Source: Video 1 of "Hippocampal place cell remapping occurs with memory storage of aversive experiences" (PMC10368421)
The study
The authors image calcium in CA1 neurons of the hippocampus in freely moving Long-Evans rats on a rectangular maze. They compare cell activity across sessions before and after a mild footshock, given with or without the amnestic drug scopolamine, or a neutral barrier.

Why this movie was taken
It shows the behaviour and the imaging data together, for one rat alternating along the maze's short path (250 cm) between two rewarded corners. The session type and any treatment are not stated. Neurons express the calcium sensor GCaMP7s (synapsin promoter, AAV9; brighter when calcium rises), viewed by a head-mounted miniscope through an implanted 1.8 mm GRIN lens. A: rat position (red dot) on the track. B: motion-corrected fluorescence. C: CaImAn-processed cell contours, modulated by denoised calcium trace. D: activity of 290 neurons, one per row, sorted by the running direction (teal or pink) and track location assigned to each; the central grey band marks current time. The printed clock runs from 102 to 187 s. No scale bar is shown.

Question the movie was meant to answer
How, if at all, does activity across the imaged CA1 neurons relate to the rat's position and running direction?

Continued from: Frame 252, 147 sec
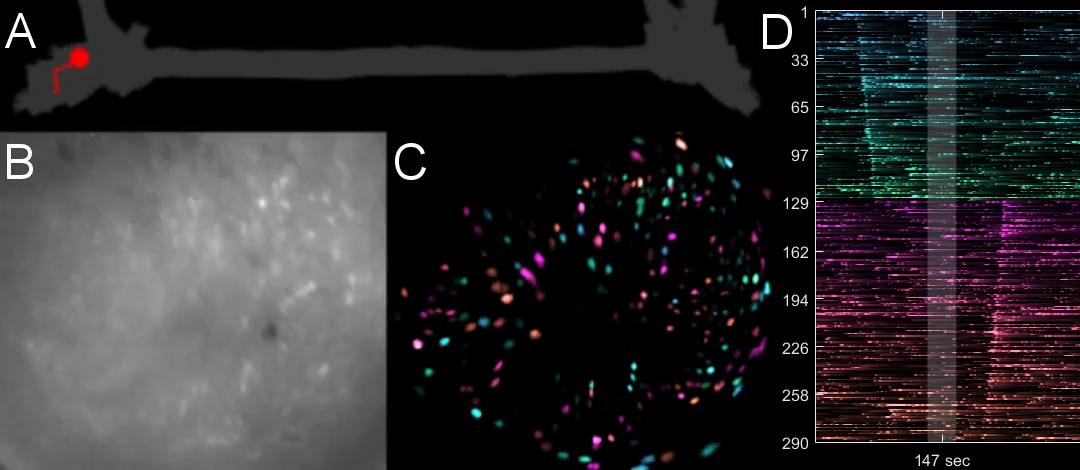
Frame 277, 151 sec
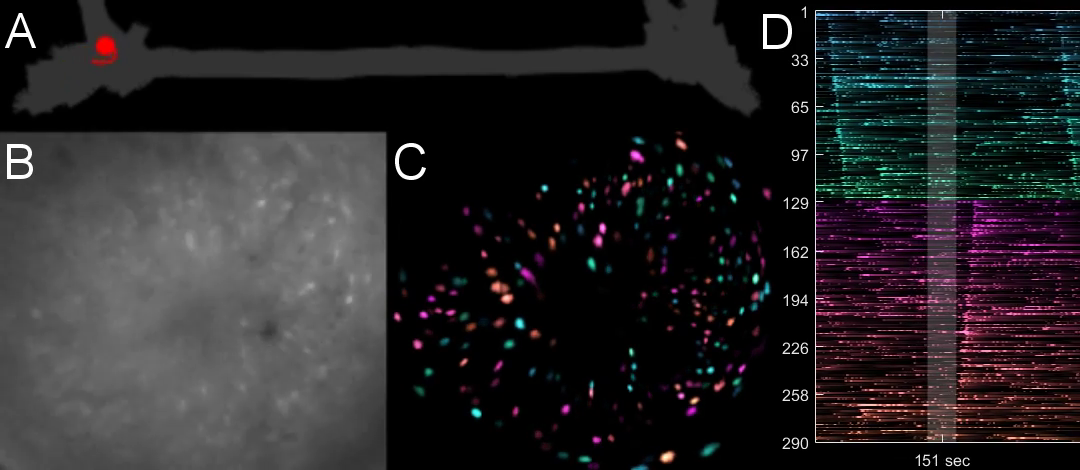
CA1 begins to shift toward the first cells of the return order as the rat leaves the side arm, but the running sequence has not yet started. The rat lingers where the arm opens until about 149 s, edges toward the straight by 150 s, then turns back toward the corner's other arm.

A late-numbered second-group cell at the lower lens edge lights up around 150 s and stays bright, and a few similar cells at the opposite side brighten too. These rows lead the return sequence, so the rat may be touching the start of their fields. Other cells do not follow that order. A long second-group cell at the lens edge that was bright in the arm fades by 150 s, whereas the elongated early-row cell that came on as the rat started moving peaks near 148 s and is still partly lit at 151 s, though its field on the straight lies near the opposite corner. A first-group cell near the upper edge also comes on. Local inputs are probably changing with position or heading, with GCaMP7s decay blurring each exit.

The return band's leading edge is now only about 2 to 3 s ahead, so this hesitation precedes the run.

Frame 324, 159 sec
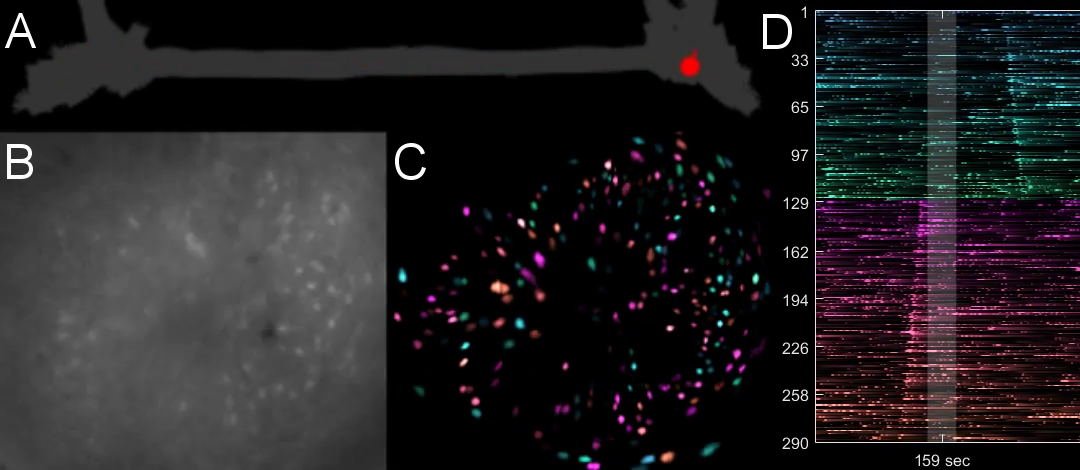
CA1 repeats its second-group sequence on a second return run, so each direction has now evoked its own order twice. The rat leaves the corner at about 152 to 153 s and reaches the opposite end by 156 s, and the slanted band crosses the time marker with later-numbered rows leading again. The first group forms no matching band. This stop lasted longer than the previous one at that end, so the sequence is tied to the run rather than to time since arrival. Time within these similarly fast runs remains a possible cue.

Two neighbouring second-group cells at the lens edge flare mid-run and fade by 159 s. An elongated cell, probably the one recruited late in the first return run, brightens by 156 s but stays lit about 3 s into the stop. Continued firing at this corner probably adds to GCaMP7s decay. A first-group cell at the far lens edge also lights during the pause, roughly 10 s before its group's next band, so CA1 is again in its mixed state.

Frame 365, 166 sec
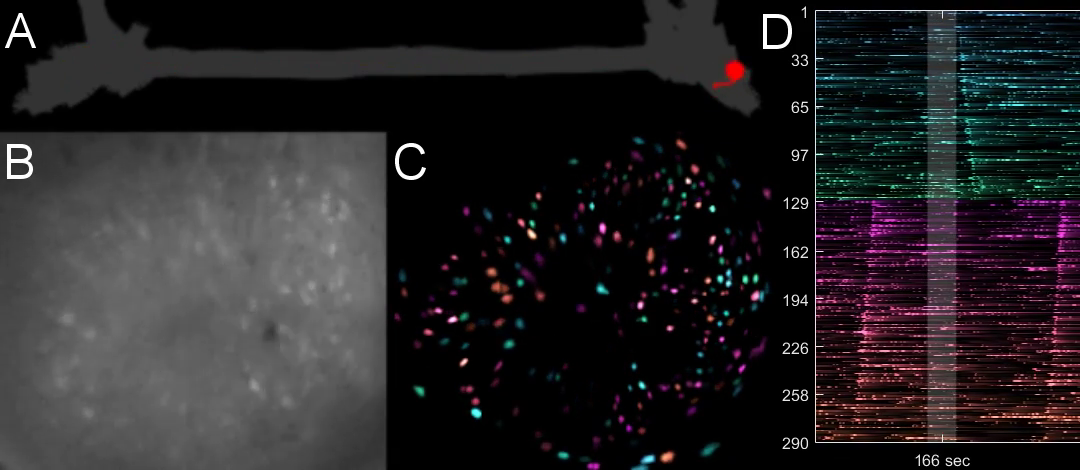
CA1 stays in its mixed pause state while the rat occupies this end of the track, but the active set turns over as the rat changes place within the corner. The rat moves into the lower side arm by about 162 s, hardly moves until 165 s, then shifts toward the arm's other side by 166 s. No slanted band crosses the time marker.

The elongated second-group cell from the return run has faded by about 162 s, as the rat leaves the corner's middle. Its neighbour, which came on only after arrival and stayed bright, fades later, between about 163 and 166 s. Continued firing near the corner's middle followed by loss of drive and slow GCaMP7s decay would explain both, though the two cells clearly differ. The first-group cell that lit at the far lens edge fades by about 164 s, while another at the lower edge brightens and stays lit, and one near the centre comes on at about 163 to 164 s, then dims. These cells may mark positions within the arm, reward or immobility.

The first group's next band is only about 3 s ahead, offering a third test of its order.

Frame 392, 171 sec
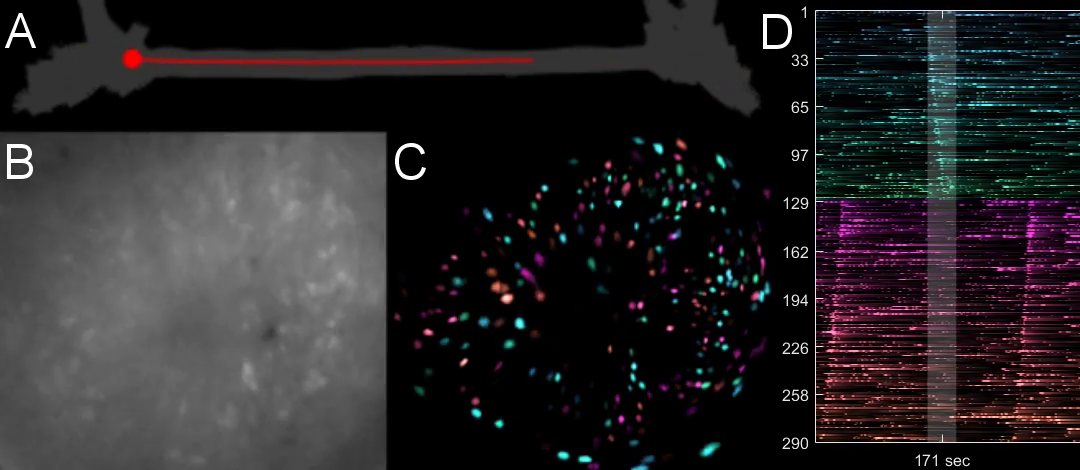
CA1 produces its first-group order for a third time as the rat makes a third run in the original direction. The rat leaves the arm by 167 s, passes through the corner at about 168 s and covers the straight by 171 s. The slanted band crosses the time marker during this run, early rows again leading, while the second group forms no matching band. First-group cells brighten at separate sites, including the upper and lower lens edges, and a second-group cell near the centre fades.

One second-group cell breaks the direction rule. The elongated cell brightens again at about 169 s, just after the rat enters the straight, then dims by 171 s. It has now come on along this same stretch in all three outbound runs, near 106, 134 and 169 s, and in both return runs, near 122 and 156 s. It comes on early in one direction and late in the other, so for this cell place, not time since the run began, sets the firing. It has also lit during stops, including at the far corner near 147 s, so this stretch is not its only trigger. Direction selectivity is therefore strong across the population but graded between cells. The second group's next band lies roughly 13 s ahead.

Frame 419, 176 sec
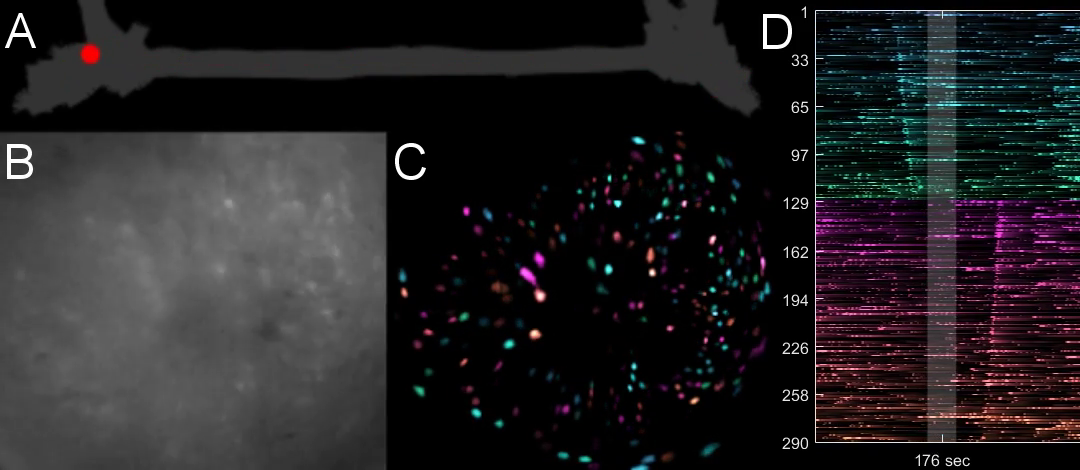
CA1 ends its third first-group sequence as the rat reaches the corner, then shifts to a pause pattern with some strongly active second-group cells. The rat slows into the corner by about 173 s and hardly moves afterwards, while the first group's band passes behind the time marker. Several of its cells dim gradually, as expected from lost place drive and slow GCaMP7s decay, but others persist.

Two late-sorted second-group cells near the centre brighten from about 173 to 174 s, and a late-numbered row becomes bright about then. Each of the two had lit at one of the earlier stops here but not clearly at both, and the block of rows that dominated the first stop stays dim. Drive from this corner or its reward may contribute, but the active set changes from stop to stop. The return band is still about 8 s ahead.

The elongated second-group cell that fires near the other end of the straight also brightens at about 174 s and stays lit, with its neighbour bright beside it. It did the same at this corner near 147 s, so it has a second source of drive here, perhaps another field, pausing or reward, on top of its place on the straight.

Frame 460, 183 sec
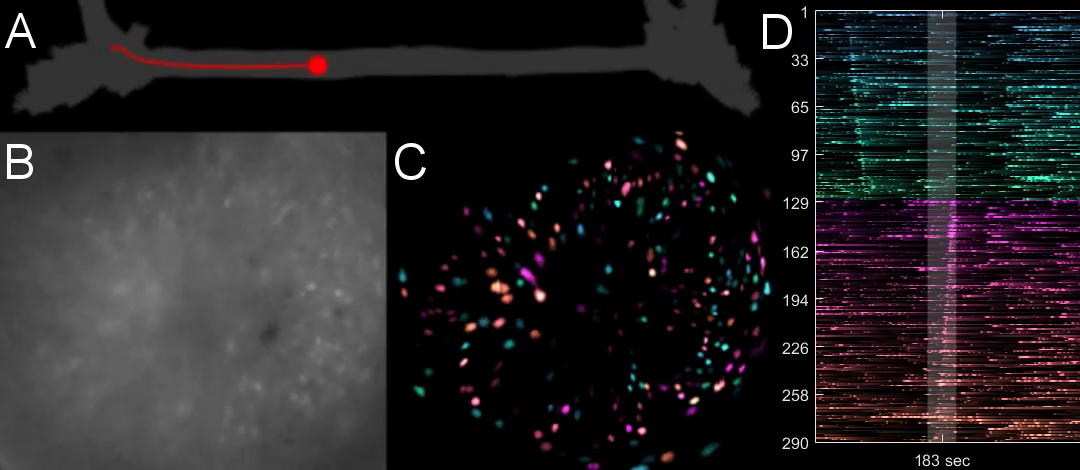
CA1 enters its second-group order for a third time as the rat begins a third return run. The rat makes small movements around the corner until about 181 s, reaches the mouth of the straight by 182 s and is about a third to half of the way along at 183 s. Only then does the slanted band reach the time marker, late-numbered rows leading and the earliest rows still just ahead, as expected mid-route. The first group forms no matching band.

Late-sorted second-group cells light up abruptly at 182 to 183 s, at the upper lens edge and on the opposite side of the tissue, while a first-group cell near the centre that was lit throughout the stop fades. The second stop here lasted about 16 s and the other two about 11 s, yet the sequence waited for the run each time, so leaving probably launches it through position- and direction-specific input, not a fixed delay.

Exceptions persist. The elongated early-row cell stays lit from 174 s into the run, well before the rat reaches its stretch of the straight, and another early-row cell at the lens edge brightens by 181 s. The elongated cell re-brightens during the stop, near 175 and 180 s, which shows repeated firing rather than decay alone.

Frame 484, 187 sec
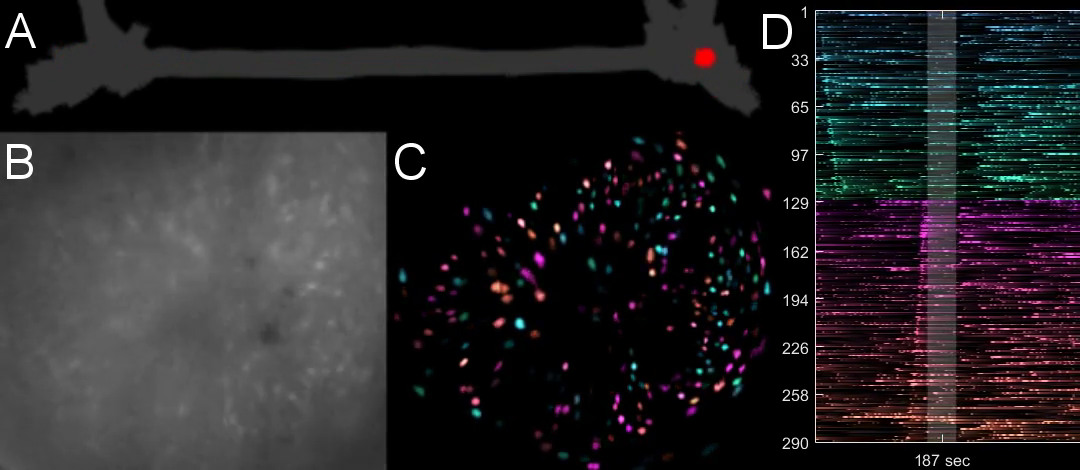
CA1 completes its second-group order for a third time as the rat finishes the return run, then drifts back toward its mixed pause state. The rat covers the rest of the straight by about 184 to 185 s, slows into the corner and stays there. As it does, the earliest second-group rows come on under the time marker, and by 187 s the band lies behind it. The first group again forms no matching band.

Late-sequence cells light at separate sites around 184 s. Those at the lower lens edge then dim after arrival, as expected from lost place drive and slow GCaMP7s decay, while others persist. The elongated cell, still lit from the stop, brightens again on its usual stretch of the straight. A first-group cell breaks the direction rule, brightening near the end of this run and staying lit. It did the same on both earlier return runs at nearly the same place, whereas on outbound runs it lights near the far end, so it appears to have a different field in each direction. The raw field brightens at arrival and recovers, again probably focus or illumination.

Each direction has now evoked its own order three times, so CA1 activity depends on position and direction together, though individual cells obey this unevenly. Elapsed running time for most cells, and sorting on these laps, remain uncontrolled.

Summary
CA1 neurons generate a direction-specific firing order while the rat runs and return to a mixed state when it stops. Each neuron is probably driven within its place field by CA3 and entorhinal inputs, with inhibition restraining others; the movie measures only the resulting calcium, which GCaMP7s reports with a slow decay. At 102 s the rat is at one corner, with both direction groups active. On outbound runs (about 106–109, 133–136 and 168–171 s), the first group activates in sequence, early rows leading. On return runs (about 120–123, 153–156 and 182–185 s), the second group activates instead, later rows leading. Each run recruits about 70–80% of the matching group and about a third of the other, which forms no matching sequence. Between runs, including stops lasting over ten seconds, small movements do not launch a sequence. Cells stay active at the corners, but which cells changes from stop to stop, and near 142 s about a quarter of both groups come on within some 1.5 s. Neither group shows a strong gradient of track order across the tissue. Nearest neighbours in the second group are somewhat more alike than chance, which signal leak could produce; two-photon work in mice found no such clustering [PMC12933062].

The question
CA1 activity relates to position and running direction together: the same straight recruits one sequence outbound and another on return. The movie answers this clearly for the population during running, but only partly for individual cells and pauses. Among these frames, 123 s best shows a return sequence at the time marker; 159 and 187 s show later return bands just behind it, and 140 s shows a completed outbound band. The 102 s frame shows the mixed pause state. Each order recurred three times despite unequal pauses. However, runs were similarly fast, about 2.4 to 3.1 s, so elapsed running time is not excluded for most cells, and sorting may include these laps. Nothing here tests shock or scopolamine.

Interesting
1. Stops at the far corner do not bring back one fixed pattern. A block of second-group rows near the middle of that group is bright from about 114 s until it fades from 122 s, during the run, but stays dim at the next two stops, when other, later rows come on (from about 138 and 172 s). A few cells do recur at two stops. The change is fairly certain; whether exact place in the arm, reward events or bursts select the cells is not. Many more stops, with reward moved or omitted, would separate these.

2. Direction rules differ between cells. An elongated second-group cell lights on the same stretch of straight in all six runs, early in outbound runs and late in return runs, so place rather than elapsed time sets its firing there; it also fires during stops at both corners. A first-group cell instead lights at one place on each outbound run and at another on each return run. I am fairly sure of both patterns. Tracking more laps, with a check for signal overlap, would show how common they are.

3. The surge near 142 s joins both groups as the rat reaches the arm's end and does not follow a running order. It could be a ripple-related burst or a shared response to reward or stopping, and neighbouring first-group cells within it may share leaked signal; confidence in its cause is low. Field-potential recording with the imaging, and two-photon imaging, would test this.

